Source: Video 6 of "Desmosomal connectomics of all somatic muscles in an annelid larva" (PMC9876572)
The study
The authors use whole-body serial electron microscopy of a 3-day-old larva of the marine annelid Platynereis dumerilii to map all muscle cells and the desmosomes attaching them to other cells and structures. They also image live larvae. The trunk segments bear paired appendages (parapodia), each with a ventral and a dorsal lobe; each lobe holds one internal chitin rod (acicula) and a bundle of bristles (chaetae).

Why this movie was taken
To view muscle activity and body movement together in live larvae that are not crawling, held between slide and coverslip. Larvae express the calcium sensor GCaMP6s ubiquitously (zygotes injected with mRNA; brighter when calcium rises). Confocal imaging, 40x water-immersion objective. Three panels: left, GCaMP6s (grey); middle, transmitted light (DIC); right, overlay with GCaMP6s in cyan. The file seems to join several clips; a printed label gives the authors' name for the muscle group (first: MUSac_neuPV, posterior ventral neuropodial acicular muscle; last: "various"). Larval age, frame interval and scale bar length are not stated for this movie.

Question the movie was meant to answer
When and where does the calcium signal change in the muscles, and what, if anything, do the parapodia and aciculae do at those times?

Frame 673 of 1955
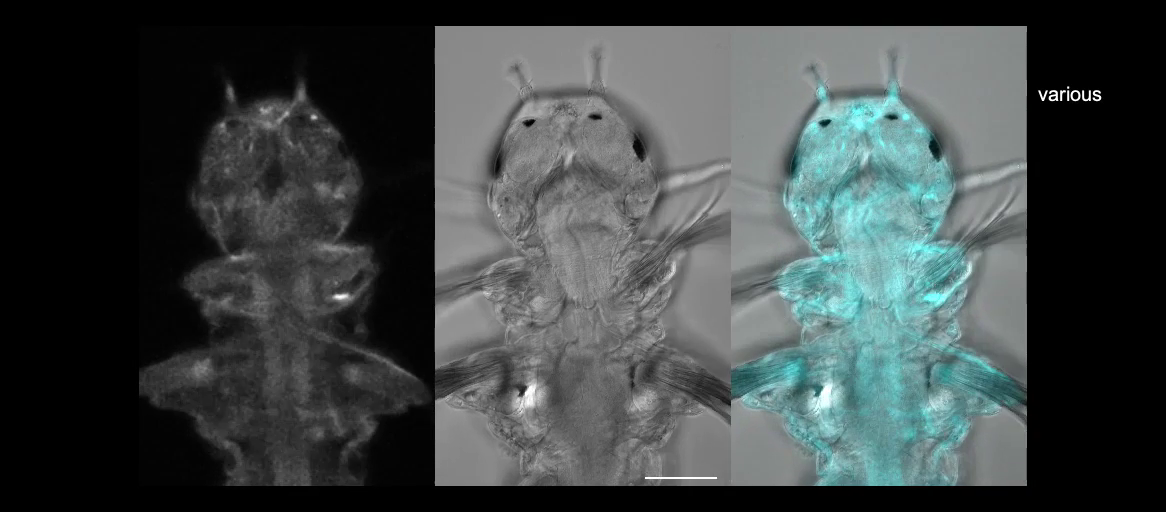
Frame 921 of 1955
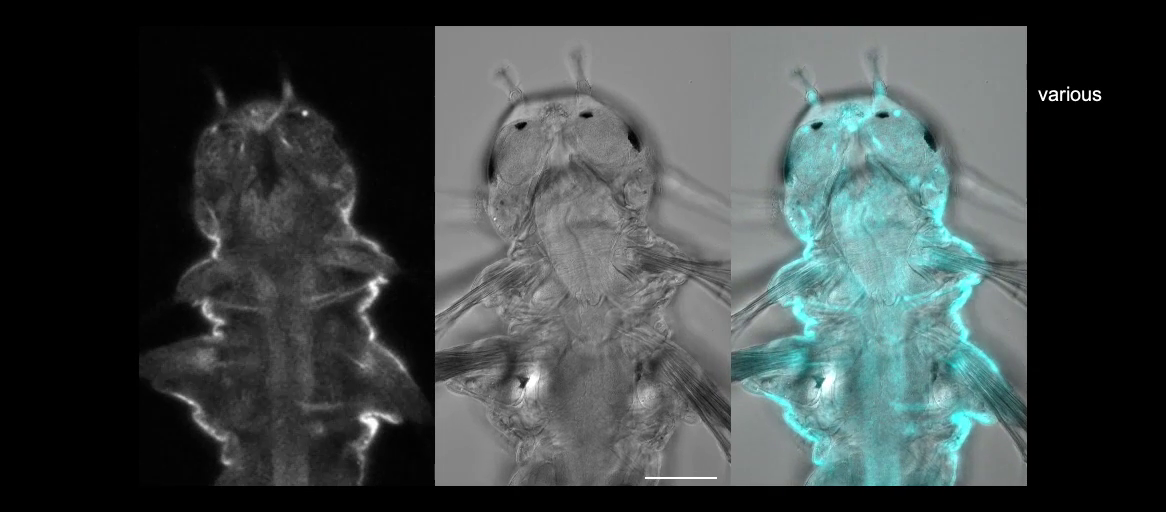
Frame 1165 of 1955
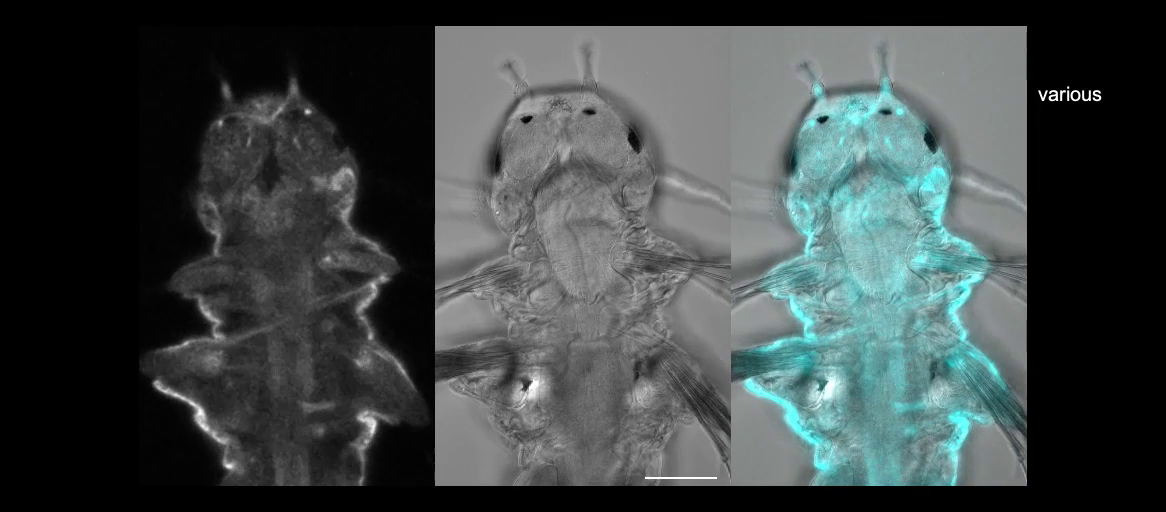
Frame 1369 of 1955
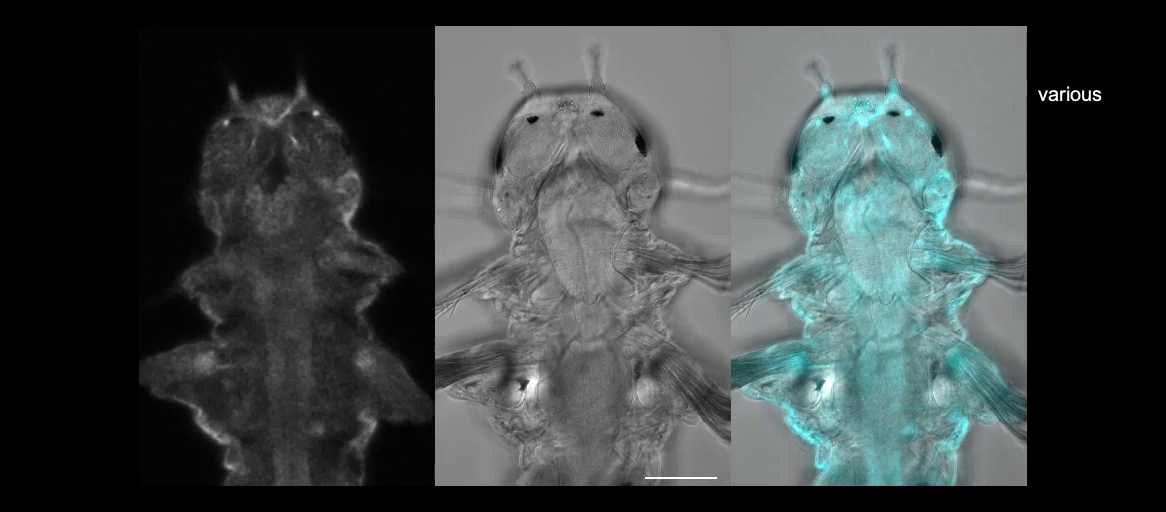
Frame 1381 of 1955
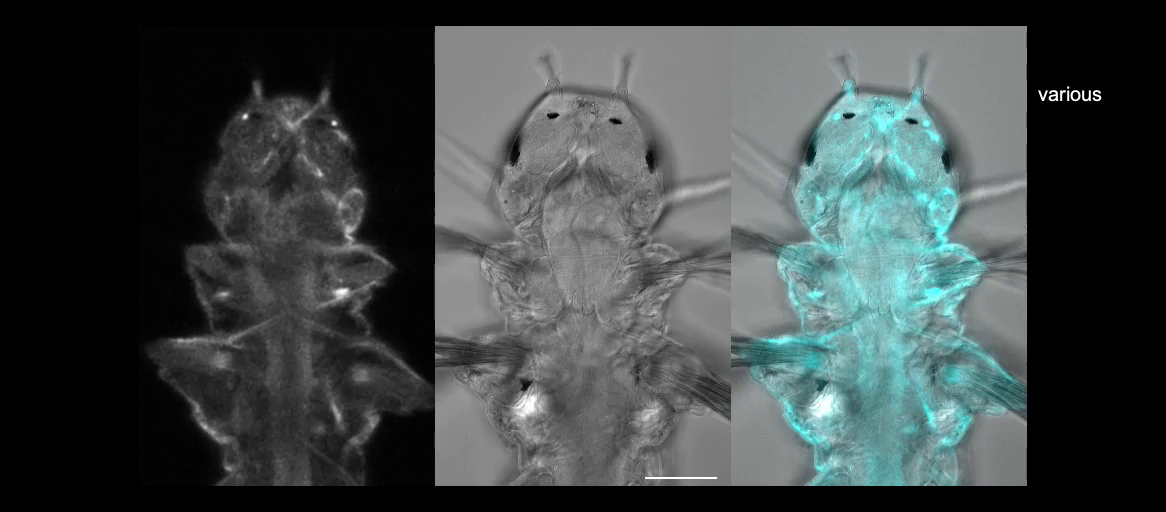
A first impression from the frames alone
Slow calcium rise along the body surface, advancing broadly front to back and later on one flank. GCaMP6s is low along the margin at 673 and 726. By 781 it is strong between the parapodia on one flank. The other flank and its second parapodium follow by about 921-1004, and the signal has largely faded by 1369-1562. This lasts hundreds of frames, whereas strokes last tens, and DIC outlines stay broadly similar. The background describes only muscle activity. Inference: epidermal (or marginal gland or ciliated) cells raise calcium in a relayed or staggered way, perhaps triggered by the strong headward burst at 649-673, stretch, compression or light exposure. The wave could be a skin-level response to muscle strain or confinement.

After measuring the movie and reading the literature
Slow calcium rise sweeps a worm larva's skin
In one film clip of a marine worm larva, made to show muscle twitches, a thin layer at the body surface lights up with the calcium sensor patch by patch, broadly from neck to trunk and later on one side behind the neck, and stays lit about seven to twenty times longer than a twitch before fading.

What cannot be shown comes first. The film has no calcium-insensitive colour, cell marker, z-stack or frame interval. So the cell type, the relay between cells, the cause and the speed stay open.

The film was taken to watch muscles twitch in larvae of the ragworm Platynereis. In its last clip, after muscle activity near frames 620-680, a thin layer following the body outline brightens. It begins at both sides of the neck (half-rise 733 and 741), then on the flank between the first and second appendages (765 right, 837 left), then on the rear of the second appendages (825 right, 901-937 left). All 7 margin regions rise 2.5- to 3.9-fold and later fall. They stay above half for 52-108 images; four muscle twitches last 6-7. The front-to-back order holds at 4 of 4 thresholds on the left and 3 of 4 on the right. The left side lags behind the neck, but not at the neck.

Focus is an unlikely cause. The interior, sharpness and position hardly change. At one of four regions, two frames of closely matched DIC texture differ threefold in margin brightness; the other three lack a close match.

Part of the event recurs in clip 1: one flank rises from 62 to 181 and stays high after the adjoining muscle relaxes, two others follow, and a fourth does not. Clips 2 and 4 show none. Clip 3 shows a fading margin by eye only, and the measure is flat. That makes 2 of 5 clips, possibly of the same larva.

The best reading is a slow calcium rise in surface epithelium, mainly epidermis (80%). Muscles also run along appendage borders, so sustained muscle activity is kept as a rival. Spread is less clear than it looks: a fixed cut shows an advancing edge, but after scaling each point to its own peak only a short distal delay of about 6 images remains, at one site. Onsets have several starting points. Relay between cells is put at 40%.

Muscle is a weak candidate trigger. Of 7 bursts, 1 was followed by an event and 1 coincided with or came just after the start of one. Coverslip pressure and laser light are plausible and untested.

The paper's text, Fig. 7 and its supplement, and Fig. 6 supplement 4 treat these recordings as muscle contractions only. The nearest opened work is the slow calcium wave of stressed fly wing discs. What remains new is its sighting in an annelid larva.

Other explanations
1. Focus or posture shift (7%). Against: one good matched-DIC pair, stable sharpness, flat interior, asynchronous onsets. For: 3 of 4 regions lack a close DIC match; no z-stack.
2. Thin muscle lying at the surface (10%). For: phalloidin in Fig. 7 supplement 1 shows MUSobP and other muscles running along the borders of the parapodia, and some lit muscle lines join the bright margin. Against: 52-108 images against 6-7 for four twitches, continuity over folds of the flank, no matching contraction. A slow sustained tone is not excluded.
3. Ciliary band cells alone (8%). For: paratroch cells sit on these segments and show GCaMP6s signals. Against: those signals are periodic and synchronous across bands; here onset is staggered and covers flank and parapodial faces.
4. Damage, compression or 488 nm light as trigger (about 40%, trigger not signal). For: coverslip, laser, and mechanically stressed fly epithelium does this. Against: reversible, no wound seen. Untested.
5. Neural or hormonal recruitment in place of relay (20%). For: necks begin nearly together; several starting points. Against: left-right lag behind the neck. Untested.
6. Display scaling or bleaching (under 2%): interior flat through the event.

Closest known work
Nearest opened: PMC4980486 (passages), slow intercellular calcium waves in Drosophila wing discs under mechanical stress, 0.4-0.8 um/s, minutes per cell, needing InsP3 receptor and gap junctions. Same: slow, long-lasting, spreading epithelial calcium rise under confinement or stress. Differs: insect disc, calibrated, mechanism tested. Left as new: the sighting at the surface of an annelid larva, with left-right lag, no mechanism.
PMC5531833 (passages opened): Platynereis GCaMP6s, synchronous ciliary band signals; no epidermal wave in those passages. PMC6294549 (passages opened): Platynereis startle, sensory neurons and muscles; no epidermal signal in those passages. Their movies were not viewed. PMC12153901 (passages opened): review of the class.
Abstracts only, not opened: PMC5317010 (waves in fly discs), PMC3629559 (wound calcium flash in fly embryo epidermis).
Ten searches of open titles and abstracts gave no annelid epidermal wave; this does not show that none exists.

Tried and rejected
Focus, drift, saturation and global brightness as full explanations. Row-wise edge kymograph mixed in posture, so contour and fixed-region measures were added. Contour half-rise times near parapodial tips and around 1100 and 1380 follow movement and were not used. The fixed-threshold front overstated spread; the peak-scaled version replaces it. My earlier twitch width of 8-11 images was replaced by 6-7. Earlier text that misnumbered the clips was corrected; "anterior oblique" is clip 3. Muscle-region onsets in a check mix several twitches and were not used. DIC motion detector failed as a burst test. A single smooth front and an absolute speed were not claimed.

